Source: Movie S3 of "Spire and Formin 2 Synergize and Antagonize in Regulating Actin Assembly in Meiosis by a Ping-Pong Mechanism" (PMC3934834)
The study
The authors use purified proteins, in bulk solution and on single filaments, to test how three actin-binding proteins, Spire, formin 2 and profilin, affect actin assembly, individually and together. These proteins act in the mammalian oocyte.

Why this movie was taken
It belongs to the single-filament measurements of Nt-Spire without formin. No cells are present. Filaments elongate from spectrin-actin seeds anchored to the coverslip of a microfluidic flow cell, in 1 µM MgATP-G-actin, 4 µM profilin and 5 nM Nt-Spire (N-terminal part of human Spire 1: KIND domain plus four actin-binding WH2 domains). Actin is from rabbit muscle; 10% carries Alexa488, so filaments appear bright in this greyscale TIRF view. Red arrows were added by the authors to mark events at filaments. Single panel. Scale bar 5 µm according to the caption. Playback is 50-fold accelerated; the methods give a 10 s frame interval for all experiments, but no clock is printed and the total duration is not stated.

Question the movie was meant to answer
How do individual filaments behave over time in the presence of Nt-Spire, and does this differ from filament to filament?

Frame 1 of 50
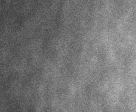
The system is purified actin growing from fixed starting points. Spectrin-actin seeds, short actin oligomers stabilised by spectrin, are anchored to the glass and leave their barbed ends free. Each new filament should therefore stay tethered at its seed, align with the flow and lengthen at its distal barbed end. With profilin in fourfold excess, most G-actin should be profilin-actin, which can add to barbed ends but not pointed ends, and profilin also suppresses spontaneous nucleation. From known rate constants, a free barbed end in 1 µM actin should add roughly ten subunits per second, or about a quarter of a micrometre per 10 s frame.

Nt-Spire is the perturbation. Its WH2 domains bind actin, and earlier work indicates that Spire can also bind barbed ends and hinder growth from profilin-actin. At 5 nM it is far too scarce to sequester much of the monomer pool, so any strong effect would more likely come from its action on filaments or their ends. Following single filaments can show whether all ends slow together or individual ends switch between states.

For now, no filament can be resolved: the field holds only uneven haze, probably labelled monomer in solution under uneven illumination. Seeds may be present but too short or too dim to detect, so Spire's effect cannot yet be judged.

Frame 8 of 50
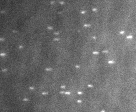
The seeds are now templating growth: about thirty short filaments have emerged at scattered, fixed sites. Most began as faint points between the second and fifth frames, brightened as labelled subunits accumulated, and now lie as short streaks along one shared axis, as expected for seed-anchored filaments aligned by flow. Several have a dimmer tail on the same side, probably the free barbed end trailing downstream and lifting slightly from the glass. So 5 nM Nt-Spire does not block all assembly from profilin-actin.

The filaments are already unequal. Some have lengthened clearly, while one that appeared early, near the centre of the field, remains compact. Spire bound to its barbed end could explain this, but so could a late start, since others became detectable only in the last few frames, or ordinary variation between short filaments. Focus also sharpens in the latest frame, so the abrupt change from round spots to streaks is not a burst of growth. Pausing cannot yet be distinguished from slow growth.

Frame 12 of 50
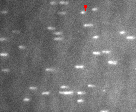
One barbed end has stopped elongating while its neighbours keep adding subunits, so growth is failing at an individual end rather than across the whole population. The filament marked by the authors stays a compact spot over these four intervals (about 40 s at the stated frame rate). Most others lengthen downstream in the same monomer pool, so actin depletion or sequestration cannot explain its arrest. The likely cause is Nt-Spire bound to that barbed end, blocking addition of profilin-actin. If Spire bound and left quickly, all ends should slow alike; a lasting difference suggests slow exchange. Sticking of the tip to the glass remains possible. The marked filament shows no clear shortening, which fits a capped end.

A few unmarked filaments also barely grow, but differences this small are hard to judge. The compact filament near the centre noted earlier has now clearly lengthened, so it was not permanently blocked; it may have started late or resumed after a pause.

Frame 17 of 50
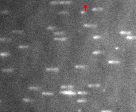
The marked barbed end is still blocked while most neighbouring ends keep elongating, so the block is now long-lived compared with subunit addition. The marked filament has stayed a compact spot for these five intervals as well, about 90 s in all at the stated frame rate, whereas the filament just downstream of it has roughly doubled in length. At around ten subunits per second, a free end should have added several hundred subunits in that time. A single slowly dissociating Nt-Spire at the barbed end would explain this, although a tip stuck to the glass or a defective seed is not excluded. Two bright filaments near the centre also lengthen less than their neighbours, possibly because of brief pauses.

One growing filament vanishes whole between frames 12 and 13. Depolymerization would shorten it progressively, so it probably broke off or lost its seed and was carried away by the flow. Nearby, a new spot brightens from about frame 14, perhaps a late-starting seed or a fragment that landed.

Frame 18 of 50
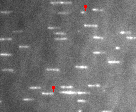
A second barbed end appears to have stopped, this time on a filament that had already grown to a length similar to many of its neighbours. Its distal tip, newly marked by the authors near the lower cluster, stays in place over this 10 s interval, while a few nearby tips seem to move slightly downstream. One interval is too short to prove an arrest, and the sharper focus in this frame exaggerates the brightening and lengthening elsewhere.

If the stop persists, it adds something the first marked filament, still a compact spot, could not show: this seed clearly supported elongation, so a defective seed cannot be the cause. The different stopping times would fit Nt-Spire arriving at random from its dilute 5 nM pool and blocking one barbed end at a time. Sticking of the tip to the glass remains possible; resumed growth after a pause would fit Spire dissociation, though release from the glass could look alike.

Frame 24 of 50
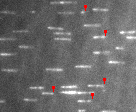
Individual barbed ends are switching from growth to arrest one at a time, and the arrests last. The second marked filament has held its tip in place for all six intervals (about 60 s), which settles the doubt in the last note. Two more filaments, one below the bright pair and one upstream of the right-hand group, lengthened at first and then almost stopped around frames 20 to 21. A third, newly marked above the bright pair, grew until now, so its arrest is unproven.

Unmarked tips advanced by broadly similar amounts, so ends look either free or blocked rather than all slowed. This favours Nt-Spire occupying single barbed ends and leaving slowly; repeated sticking of tips to the glass is less likely but not excluded. None of the stopped filaments clearly shortens, as expected for capped ends.

The first marked filament remains compact, with no sign of release. By contrast, an unmarked compact spot on the right has become a short streak, either a late start or resumed growth.

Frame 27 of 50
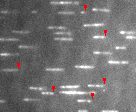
Barbed ends keep being captured one at a time, and none of those already marked lets go. The filament above the bright pair holds its tip for all three intervals, about 30 s at the stated frame rate, so its arrest, unproven in the last note, is now supported. A sixth marked filament, near the upstream edge, had grown as long as its neighbours, but its tip has barely moved since frame 24. Most unmarked ends still advance, though unequally because dim tips blur in and out of focus, so monomer has not run out.

If Nt-Spire caused all six arrests among about thirty filaments, an end is blocked at roughly 0.001 per second, or about 0.2 per µM per second at 5 nM. That is slow for simple binding, and profilin-actin probably competes for the same end. Together the marked ends have stayed stopped for several hundred seconds without a release, suggesting that Spire typically stays bound for minutes. Unmarked arrests would raise the capture estimate, and tip sticking remains possible.

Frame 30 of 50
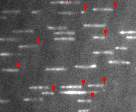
Blocked barbed ends are accumulating while the rest of the population keeps growing. Three more filaments receive marks: a dim one on the upstream side, the upper of the bright pair, and one near the compact first filament. All three lengthened until about frame 29 and barely moved in the last interval, so these arrests rest on about 10 s and need confirmation. A fourth mark, cut off by the upper border, sits where the upstream of two overlapping filaments probably ends. That tip seems to have stopped by about frame 27, while its downstream partner grows on.

The six earlier marked ends hold for another 30 s without regrowth or clear shortening. That makes roughly ten minutes of combined arrest without a release, so Nt-Spire, if responsible, probably leaves an end less often than about once every few minutes.

Many unmarked neighbours still advance by similar amounts, which again argues against monomer depletion. The new stops come faster than my earlier estimate of 0.001 per second, but this could be chance clustering of random captures, or some may prove to be pauses. One long growing filament at the lower border vanishes whole between frames 29 and 30, so it probably broke at its base or lost its seed rather than depolymerizing.

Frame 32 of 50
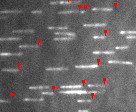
Barbed ends keep switching off one by one, and about a dozen of roughly thirty filaments now carry arrest marks. The three marked in the last note keep their tips in place for another 20 s, so their arrests are better supported. Three new marks appear: on the filament just upstream of the compact first one, on the central filament with the bright tip, and on a dim one at the upstream edge. The central tip advanced until this frame, so its arrest starts now at the earliest, and the other two need confirmation too. Its bright tip probably lies close to the glass, where sticking is a fair alternative to Nt-Spire.

Several unmarked tips still move downstream, so monomer remains available. My earlier capture estimate now looks low: if all marks prove real, it rises to about 0.002 per second per free end. The older blocked ends show no regrowth, consistent with slow Spire release.

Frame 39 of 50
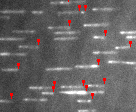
One blocked barbed end appears to have let go, the first sign in this movie that the arrest can reverse. The filament downstream of the compact first one, stopped since about frame 29, held its tip until roughly frame 37. The tip then edged downstream and the authors dropped its mark at frame 38. Nt-Spire leaving the end after about 80 s would explain this, though release from the glass could look alike, and the faint advance needs confirmation.

Capture continues: the right-hand filament and the upper of the central three stop around frames 33 and 34, and two more near the bright pair are marked now. The lower bright one may have stopped earlier. The other marked ends hold, including the three flagged at frame 32. One apparent release in nearly half an hour of combined arrest still means slow dissociation, while unmarked ends keep elongating.

At the upper border, the two overlapping filaments show the contrast directly. The upstream one still appears to end at the cut-off mark, while its partner's tip has moved further downstream.

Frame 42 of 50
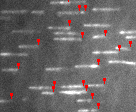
The blocked barbed end that seemed to let go has regrown: the filament downstream of the compact first one has moved its tip clearly further over 30 s. Its arrest was therefore reversible, as expected if Nt-Spire dissociated, though release from the glass would look much the same.

Capture still outpaces release. Three more ends are marked: the lowest filament, the lower of the central three and the one beneath the right-hand marked filament. The central tip crept forward until now, so its arrest is the least secure. The other marked ends hold, and more than half of the visible filaments are now probably blocked.

Three unmarked filaments also drop out: one near the lower cluster, one just downstream of the brightest filament and one at the upstream edge. The first vanishes within one interval, leaving a faint spot at its base, so breakage near the seed, perhaps from light damage, is likelier than depolymerization. The upstream one dims first and may have left focus.

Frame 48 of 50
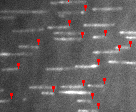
Release is now catching up with capture: three more blocked barbed ends appear to have let go, and no new arrest is marked in these 60 s. The lower bright filament gives the best evidence, since its tip held until about frame 46 and then advanced downstream. The filament just upstream of the bright pair begins to show a trace of signal past its old tip, so its regrowth is less certain. The one just upstream of the compact first filament also loses its mark, but it ends against that bright spot, which would hide a short advance.

More releases are expected as more ends become occupied, because each bound Nt-Spire can dissociate. Four apparent releases in almost an hour of combined arrest suggest roughly 0.001 per second. With my earlier capture estimate, half-occupancy would fall at a few nanomolar, in line with the nanomolar affinity that a review gives for Spire at barbed ends (PMC4506460), though release from the glass could contribute.

The first end to be released advanced until about frame 45 and has since stood still, too briefly to call a second capture. Unmarked ends keep elongating, so monomer remains available. The other marked ends hold without clear shortening, and the compact first filament remains blocked after more than six minutes.

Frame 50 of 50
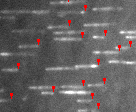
The barbed ends stay divided into blocked and growing groups to the end of the movie. Over these last 20 s no mark is added or removed, and the fifteen fully visible marked filaments neither regrow nor clearly shorten. Meanwhile several unmarked ends still lengthen, so polymerizable actin remains: the downstream of two filaments that now meet end to end near the upstream edge, the one with a bright base below them and, more faintly, the central filament beside the marked bright-tipped one. The fainter tails in this last frame fit lost focus rather than depolymerization.

The filament just upstream of the bright pair now reaches slightly past its old tip, which supports its release. The one just upstream of the compact first filament remains undecided, because that bright spot would hide the short regrowth expected. The first end to be released has not clearly advanced since about frame 45. It may have been captured again, although its tail is dim. My dissociation rate is therefore rough.

Overall, ends stop at different times, stay stopped for minutes and occasionally resume. This is best explained by single Nt-Spire molecules binding and slowly leaving barbed ends, a reversible cap. Spire itself is unlabelled, so a Spire-free control would be needed to exclude sticking to the glass.

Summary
Spectrin-actin seeds anchored to the glass template actin filaments, which lengthen downstream at their barbed ends, probably mainly from profilin-actin. At the stated 10 s interval, most seeded growth became visible from about 10 to 70 s (frames 2 to 8), and a few filaments started as late as about 200 s. The first marked end had stopped by about 110 s, while its neighbours continued. Other ends grew first and then stopped singly from about 170 s. Marks accumulated fastest between about 280 and 410 s. One end resumed growth around 370 to 410 s, the lower bright filament did so near 460 s, and a third advanced slightly by 480 to 490 s. A fourth mark was dropped where regrowth could not be judged. At 490 s, fifteen fully visible filaments were still marked as arrested, without clear shortening, while others lengthened. A sixteenth mark, cut off by the border, probably belongs to the upstream of two overlapping filaments.

Monomer was therefore still available. The best explanation is that single Nt-Spire molecules bind barbed ends rarely, block them for minutes and then leave. Spire itself is unlabelled, so its presence at ends is inferred.

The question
Filaments do differ: an individual barbed end grows or stops while neighbours in the same solution do otherwise, and some stopped ends later resume. The movie shows this heterogeneity clearly. Frames 12 to 17 show the first arrest, frames 18 to 27 arrests after normal growth, and frames 28 to 42 the accumulation. Reversal is clearest in frames 37 to 45, with shorter advances in frames 46 to 50.

It only partly answers whether Nt-Spire causes the pauses. There is no Spire-free control with the same anchored filaments: the paper's other movies contain formin and show filaments that are not held in line by flow. A tip stuck to the glass could look similar. Few releases, faint tips and a finite recording also make any rate estimate rough.

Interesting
1. Blocked times vary widely. The first marked filament stayed compact for over six minutes, whereas another resumed after about 80 s, grew until about frame 45 and then stood still again without a mark. This could be chance in a single slow release step with recapture, or binding states using different numbers of WH2 domains; a defective seed could explain the first. Confidence is low. Labelled Spire, many dwell times and WH2 mutants would test it.

2. At least three filaments appeared late: the right-hand spot at about frame 14, the lowest filament at about frame 17, and a dim one near the upstream edge at about frame 21. The first two later stopped, around frames 33 and 40. Spire may block seeds before growth begins, or filaments may land from solution. The late growth is clear, the cause a guess. Varying Spire concentration and comparing start times without Spire would test it.

3. Five filaments vanished, four of them abruptly within one interval: one between frames 12 and 13, one at the lower border between 29 and 30, one near the lower cluster between 39 and 40, leaving a faint basal spot, and one downstream of the brightest filament between 40 and 41. The fifth, at the upstream edge, dimmed and looked shorter before it was lost between 41 and 42. Light damage or detachment is likely; severing by Spire, reported in other work (PMC4506460), is possible. Confidence is low. Comparing loss across light doses, with and without Spire, would separate these.

